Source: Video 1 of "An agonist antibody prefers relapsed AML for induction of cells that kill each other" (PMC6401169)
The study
The authors treat human acute myeloid leukaemia (AML) cells, isolated from patients, with an agonist antibody (clone 3D9) against the thrombopoietin receptor, and test what this does to the cells in culture, particularly cells from patients who have relapsed after treatment.

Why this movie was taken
Earlier tests used whole cell populations; this one follows individual cells. The whole AML population (relapsed, according to the methods) was treated with 10 μg/ml antibody for 4 days, then undifferentiated AML cells were added as target cells. The methods give a ratio of 2 antibody-treated cells to 1 target cell, in a 96-well plate at 37 °C and 5% CO2. Single-panel bright-field time-lapse on an In Cell Analyzer 6000; no fluorescent marker is described, and the blue tint is not said to report anything. Recorded for 6 h in 45 frames; the frame interval is not stated, and no clock or scale bar is visible in the frames supplied.

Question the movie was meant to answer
How do antibody-treated and added untreated AML cells behave when cultured together, do they make contact, and what happens to each over time?

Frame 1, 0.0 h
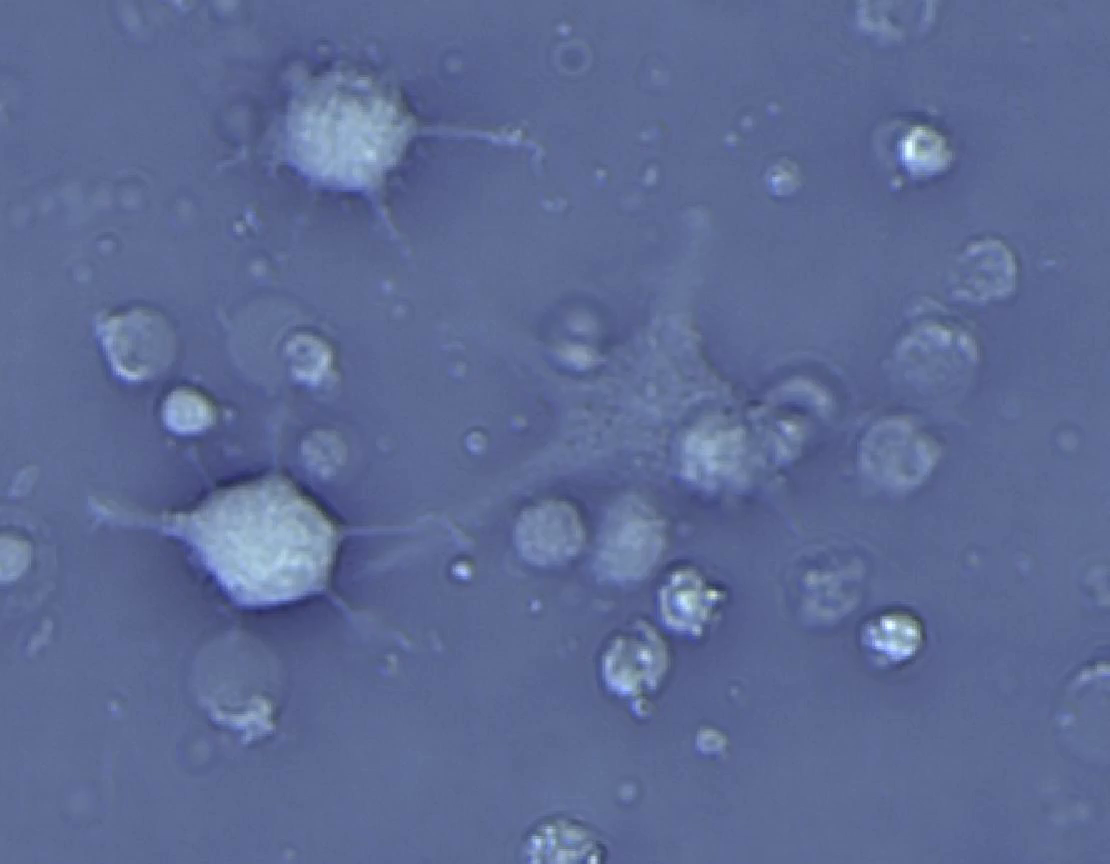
The culture mixes AML cells from a relapsed patient that have had four days of the receptor-agonist antibody with freshly added, undifferentiated AML cells. Leukaemic blasts are arrested myeloid precursors, normally round and loosely attached. The thrombopoietin receptor signals mainly through JAK2 and STATs, and its sustained activation can push responsive precursors toward maturation; in earlier work, agonist antibodies of this kind drove some AML cells toward dendritic-like or killer-like states. The experiment asks whether the treated cells engage their untreated relatives, and with what consequence.

Already the population is strikingly heterogeneous. Two large, thick-bodied cells send out thin, branching processes, which probably contain actin and hold them to the substrate; a third has spread into a thin sheet with long arms, one reaching toward a neighbour's process. These are probably antibody-treated cells that have differentiated, since blasts rarely look like this. The many smaller round cells could be added targets or treated cells that did not respond, because nothing labels them. Several round cells lie on or against the spread cell, though overlap does not prove adhesion. Other cells are pale and swollen with a condensed clump, or shrunken and lumpy, so some death probably predates the recording and cannot be credited to contacts filmed later.

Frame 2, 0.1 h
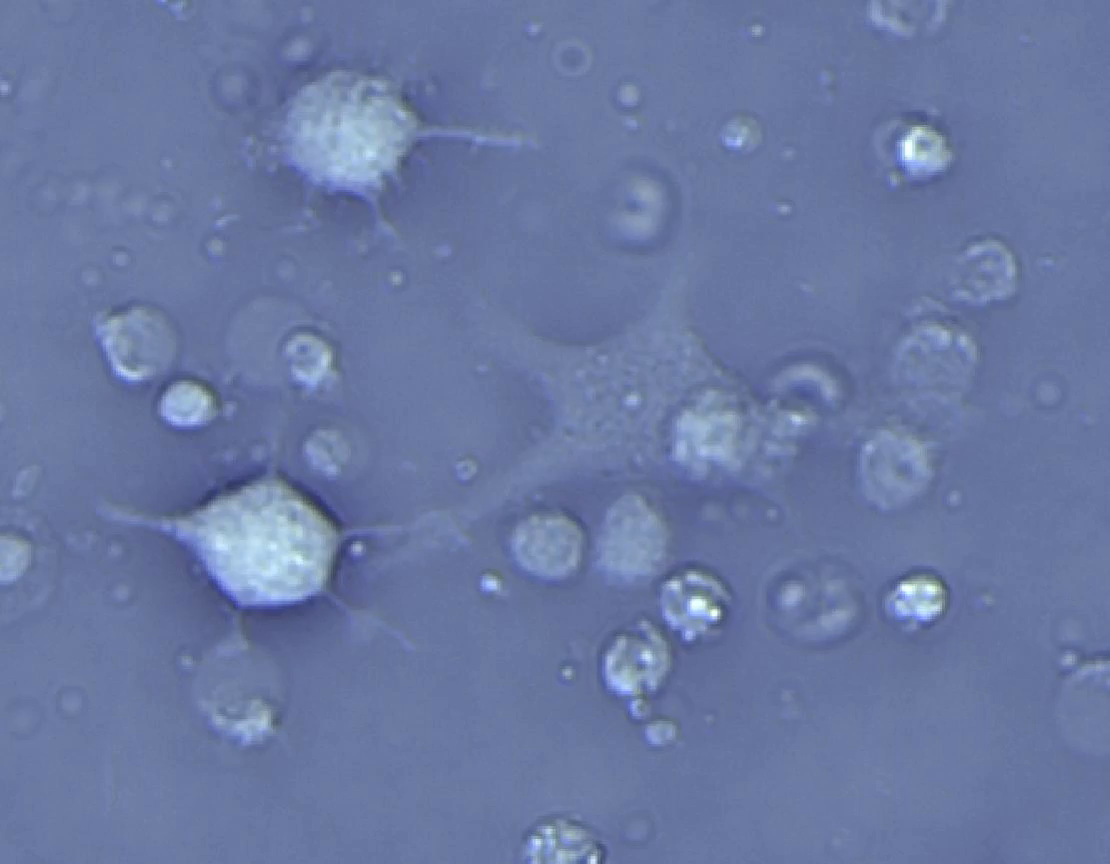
The spread cell is remodelling its edge within minutes, so it is alive and its cytoskeleton is active. Its upper arm has thinned and its opposite shoulder has drawn out into a broader arm, with smooth inward-curving margins between them. Such margins usually mean contractile actomyosin is pulling between fixed adhesion points. Its long arm still meets the process of the thick polygonal cell, so that contact, or close overlap, persists. The thick cells barely move their bodies but adjust their processes: the upper cell's branched tip now looks simpler, and the polygonal cell shows a short process toward the swollen cell below it, although focus may have revealed it.

The round cell that overlapped the spread cell's upper shoulder is no longer there, and a similar one now lies beyond the upper arm. If they are the same cell, it was only loosely held, probably drifting. The larger round cell on the opposite flank remains, making it the better candidate for real adhesion. No new death is clear.

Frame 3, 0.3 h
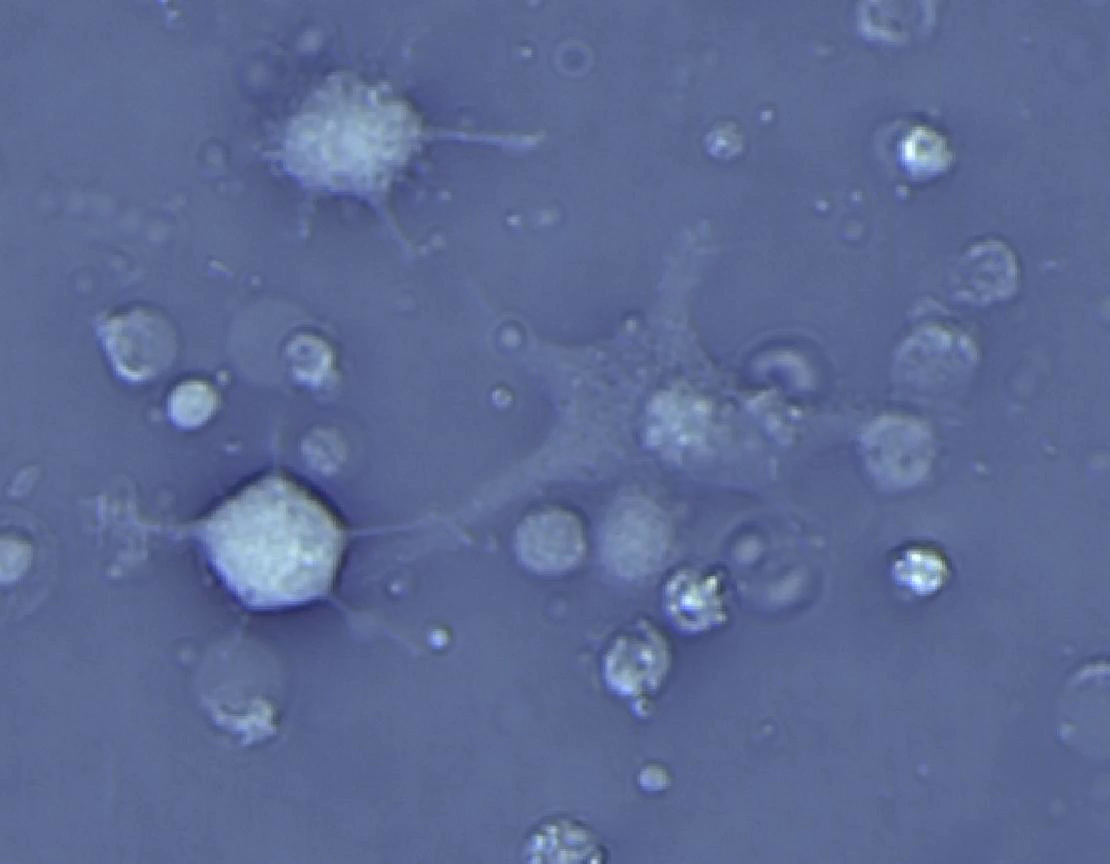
The treated-type cells are probing in several directions at once, most likely by local actin assembly at their tips. The spread cell extends its upper arm to a broader, frayed end while its opposite shoulder withdraws, leaving a fine strand that may be a retraction fibre still anchored to the plate. On its far flank, a faint process now reaches the edge of a neighbouring round cell, a possible new contact. The polygonal cell turns a simple process into a branched, feathery tip, and the upper thick cell lengthens its lower process.

The lumpy round cell on the spread cell has shifted inward. It may be adherent cargo carried by cortical flow, or the spread cell's own thick central region, so its identity as an attached target is less certain than I suggested. The swollen, vesicle-filled cell moves beside a granular cell without visible processes, so probably by drift. That granular cell's margin becomes more ragged, but this alone does not establish killing.

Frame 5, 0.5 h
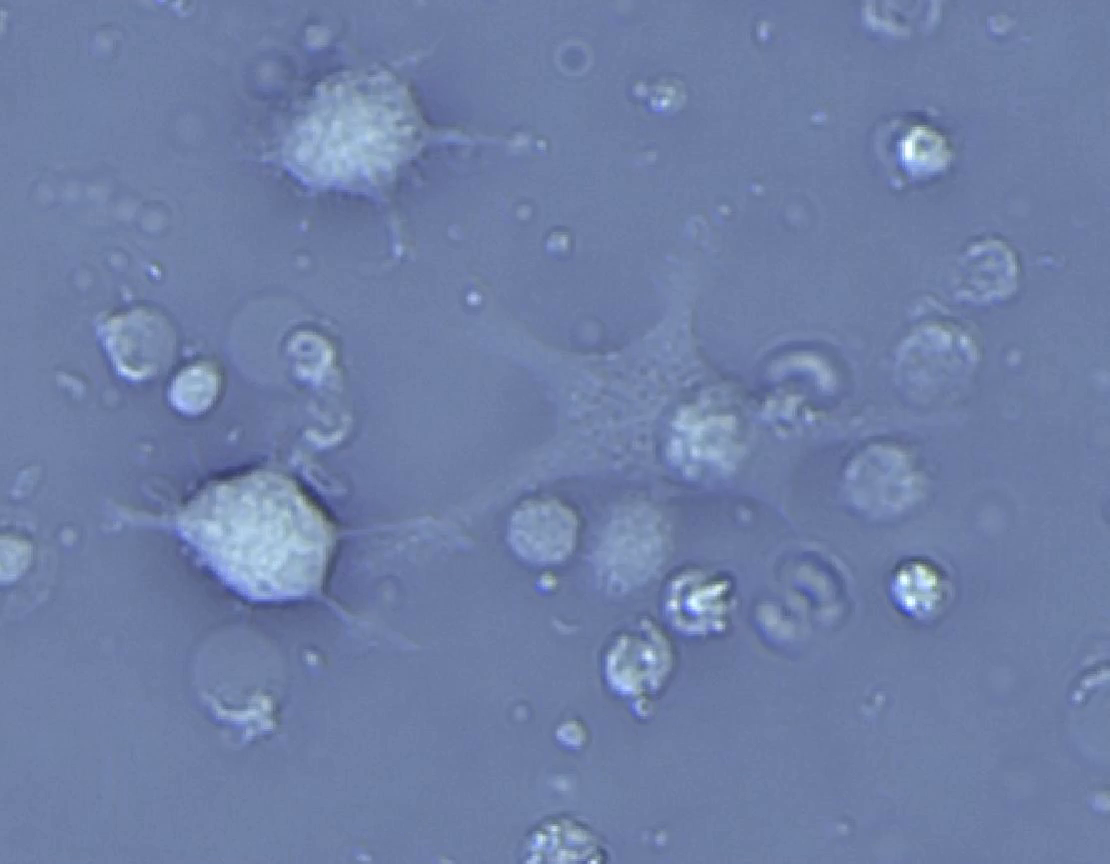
The polygonal cell shifts its body, with protrusion appearing to lead and contraction to follow. Its branched far-side tip first condenses into a thick arm, then the body lengthens and advances that way. The processes behind it stay anchored, and the one facing the spread cell still overlaps its long arm, so this connection tolerates movement. The small pale cell above it is no longer distinguishable, and curled material now lies between a neighbouring shrunken cell and the polygonal cell's edge. This could be membrane from a disrupted cell or drifting debris; no capture is visible.

The spread cell re-extends the shoulder it had withdrawn and sharpens a second point on its far flank. The possible contact I proposed there now looks transient or only overlap: the round neighbour has moved away, and the process extends past its former position. The lumpy body slides back outward, favouring movable material over a fixed part of the spread cell. The vesicle-filled cell separates from the granular one, which remains intact.

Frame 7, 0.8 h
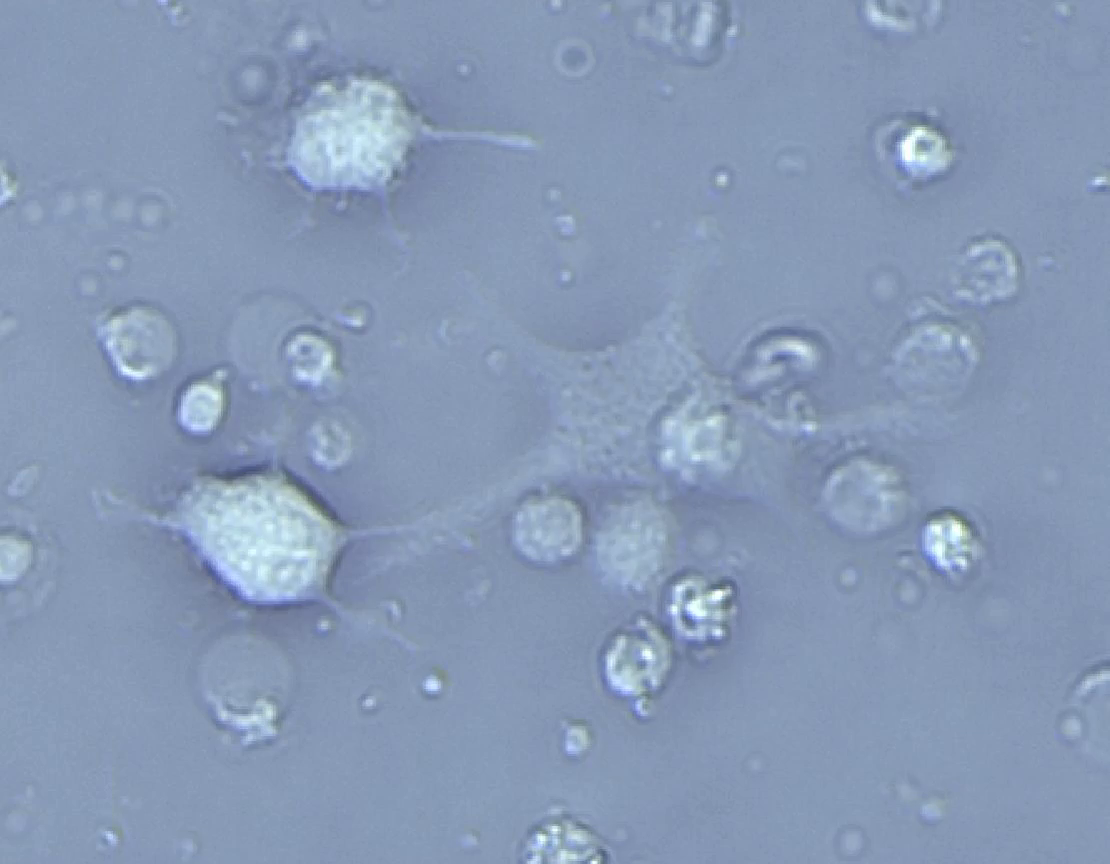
The anchored cells now separate themselves from the floating ones by behaviour. The upper thick cell shifts from several processes to one dominant one: the process on the side away from the swollen cells becomes a straight, thicker spike, while the lower process thins to faint strands and the body rounds slightly. Local actin growth with withdrawal elsewhere probably explains this, an early sign of polarising. The polygonal cell's forked tip persists, and so does its bridge to the spread cell, whose opposite arm broadens toward a pale round cell without clearly holding it.

The vesicle-filled cell sweeps across the spread cell's flank and is gone within one frame, so it floats above and was not captured. A bright granular cell also touches the round neighbour and parts from it, both intact. The lumpy body stays put throughout, so my inference that it moves freely was too strong; it may be adherent or the spread cell's own centre. Beside the polygonal cell, the small pale cell is visible again in its old place, now with a bright curved rim. It was therefore not captured or destroyed; the curled material probably only lay over it, although its own rim may have changed. No contact-linked killing is visible.

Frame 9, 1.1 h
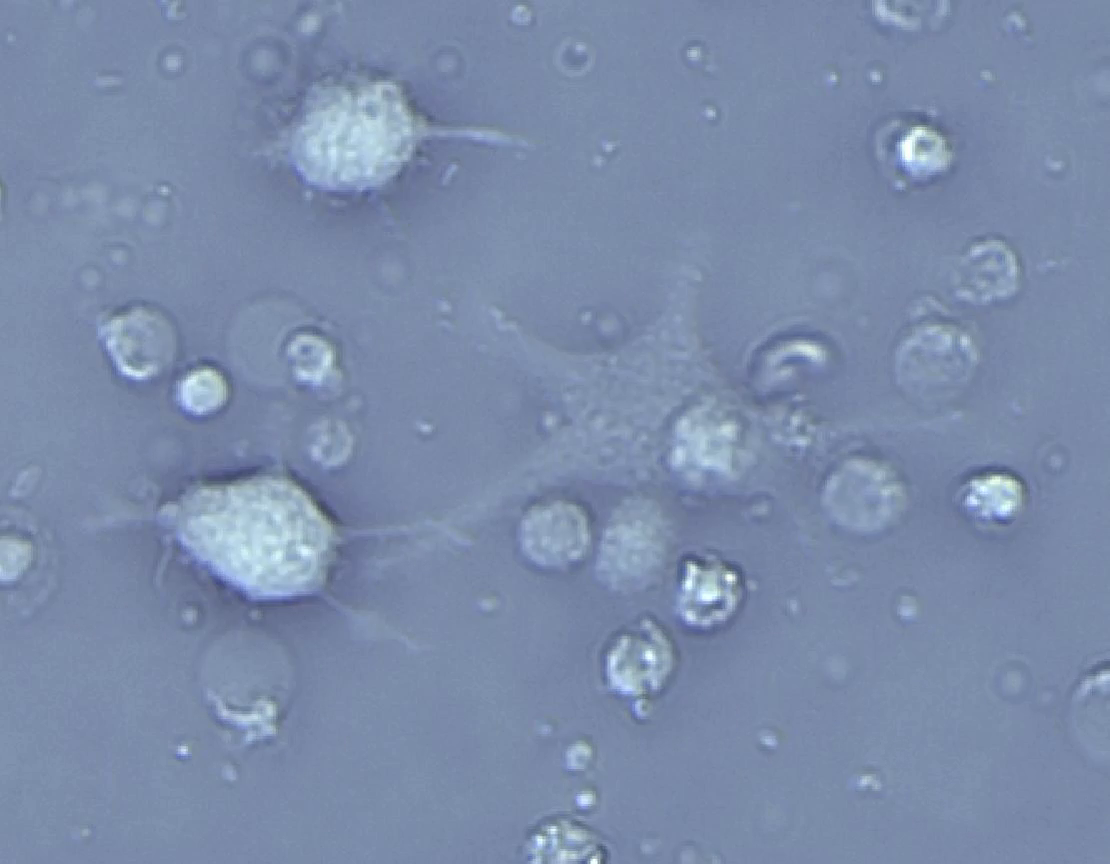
The anchored cells keep trading one protrusion for another, and none has visibly captured or killed a neighbour. The polygonal cell pushes its far-side tip into a broad arm, where a curled, ring-like body appears. Within one further frame the arm has pulled back to a small knob with faint strands, and the ring is gone. This fast cycle suggests a protrusion that failed to anchor before contraction withdrew it; I cannot tell whether the ring was a membrane fold or drifting debris. The bridge to the spread cell survives.

The spread cell's arm toward the pale round cell narrows to a thread while its opposite shoulder sharpens into a granular point, so that broadening was brief and its effort has shifted. The upper thick cell loses most of its lower strands and rounds further but keeps its spike, supporting polarisation.

Of the two paired granular cells, one reshapes its lumpy margin and moves off its partner, perhaps by blebbing or rolling. The shrunken cell near the polygonal cell loses its pointed tip and becomes round.

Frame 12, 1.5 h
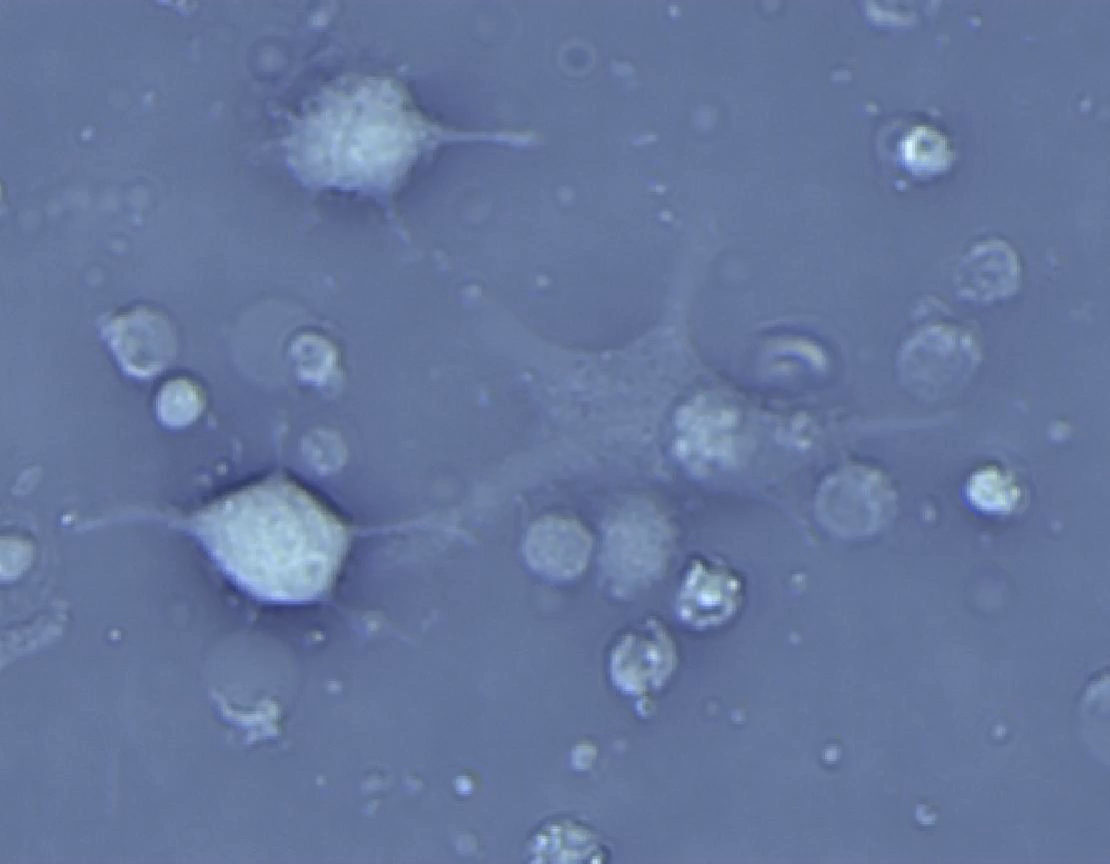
The polygonal cell settles into a stretched, tension-bearing shape. Its far-side knob tapers, then draws out into a long, smooth process opposite the bridge to the spread cell, while the body becomes a taut, sharp-cornered diamond and shifts slightly toward the bridge. This looks like actomyosin pulling between two held ends. The new process follows the faint strands left by the earlier retraction, so I was probably wrong that this protrusion had failed to anchor. A fine process also rises from its upper corner, passing beside a small round cell without clearly touching it, as the lower process fades.

The upper thick cell keeps its spike but regrows a thin lower process and becomes more angular, which weakens my case for stable polarisation. The spread cell's upper arm narrows and its adjoining margin curves inward more deeply, again suggesting contraction.

The shrunken round cell slides steadily past its granular neighbour, and the paired granular cells remain intact. I see no engulfment or new death.

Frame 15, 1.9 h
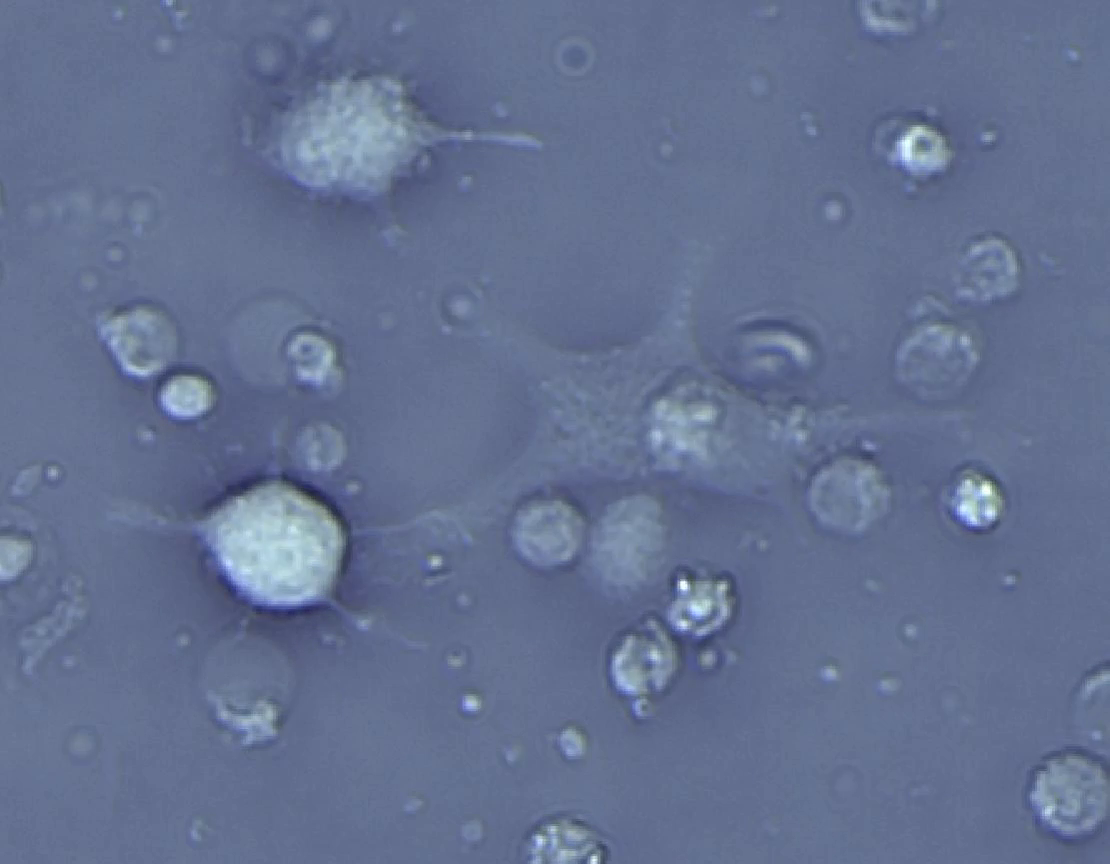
The polygonal cell gives up much of its stretched shape, probably because its far-side anchorage slips and cortical tension rounds the body. The long process opposite the bridge shortens and grows faint first, then the diamond's pointed end blunts, so the tension-bearing state I described was not a settled one. Its bridge to the spread cell persists, while a thin, beaded process sharpens at its lower corner and a short one points toward the swollen cell remnant, without a clear effect on it.

The upper thick cell keeps its spike and bulges on the opposite side, while its lower process briefly thickens and then withdraws to a remnant.

The lumpy body shifts inward across the spread cell and uncovers a smooth, granule-free oval beside it. That oval is the likelier nuclear region, so the lumpy body is more probably a separate cell lying on the spread cell, or already inside it.

One granular cell keeps turning and presses against its partner again, which fits rolling better than blebbing; the partner has scarcely changed since the start, as a corpse would. The round cell that had slid along the spread cell's flank now rests against its far lower corner, a new candidate for adhesion. Another granular cell rapidly enters the field, probably drifting.

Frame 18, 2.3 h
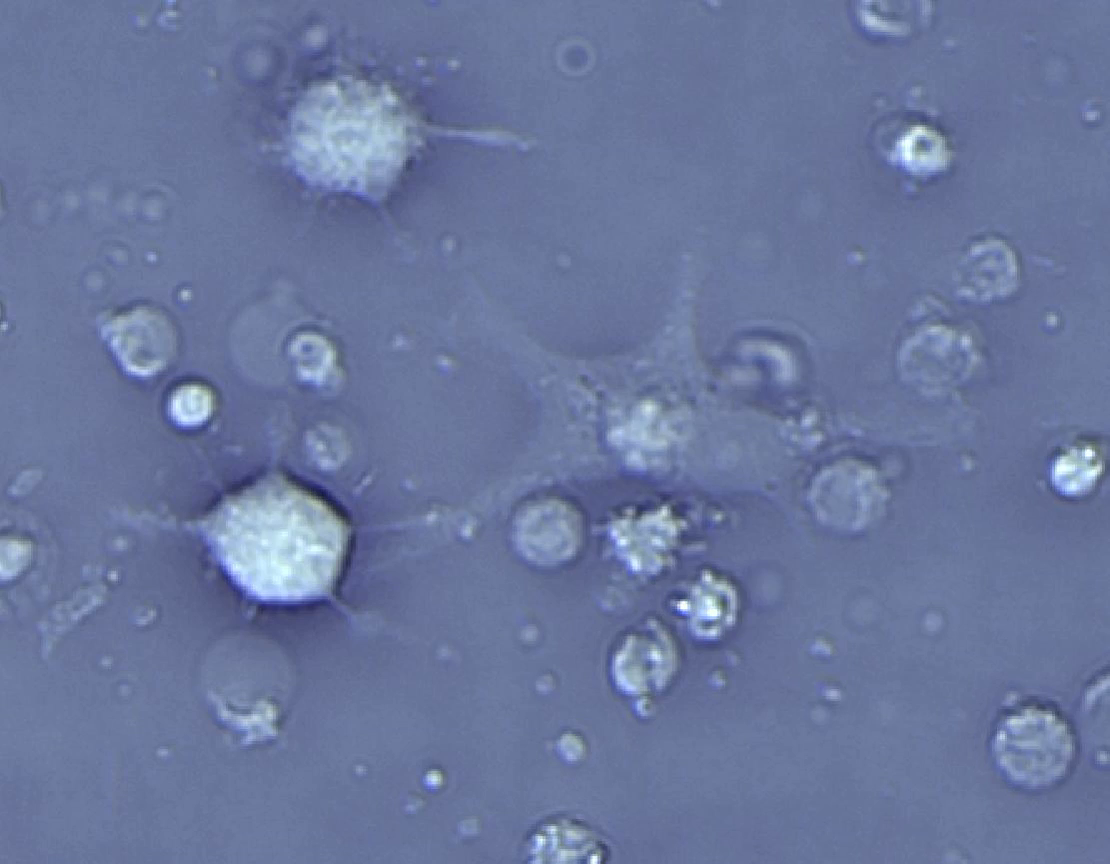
A cell beside the spread cell's lower margin now appears to be dying, the first clear case in this recording. At 1.9 h it was a pale, soft-edged oval; by 2.0 h it had become a compact, knobbly mass, and over the next two frames its surface broke into irregular lobes with small bodies around them. This fast sequence suggests apoptotic blebbing, with contractile cortex pushing out membrane and then fragmentation. The pale oval had held this place beside the round neighbour since the start and no other cell arrived, so it is almost certainly the same cell contracting. It lies close below the spread cell's margin and near a granular cell, but no process clearly grips it, and its round neighbour looks unchanged. Killing by contact is therefore possible but not shown.

The polygonal cell keeps its bridge and regrows a process from its upper corner, restoring a multi-anchored shape. The upper thick cell re-extends its lower process, which stays out through this interval, and keeps its spike. The lumpy body continues across the spread cell. The smooth oval it uncovers now shows a faint central spot, as a nucleus with a nucleolus would, which further argues that the lumpy body is a separate cell.

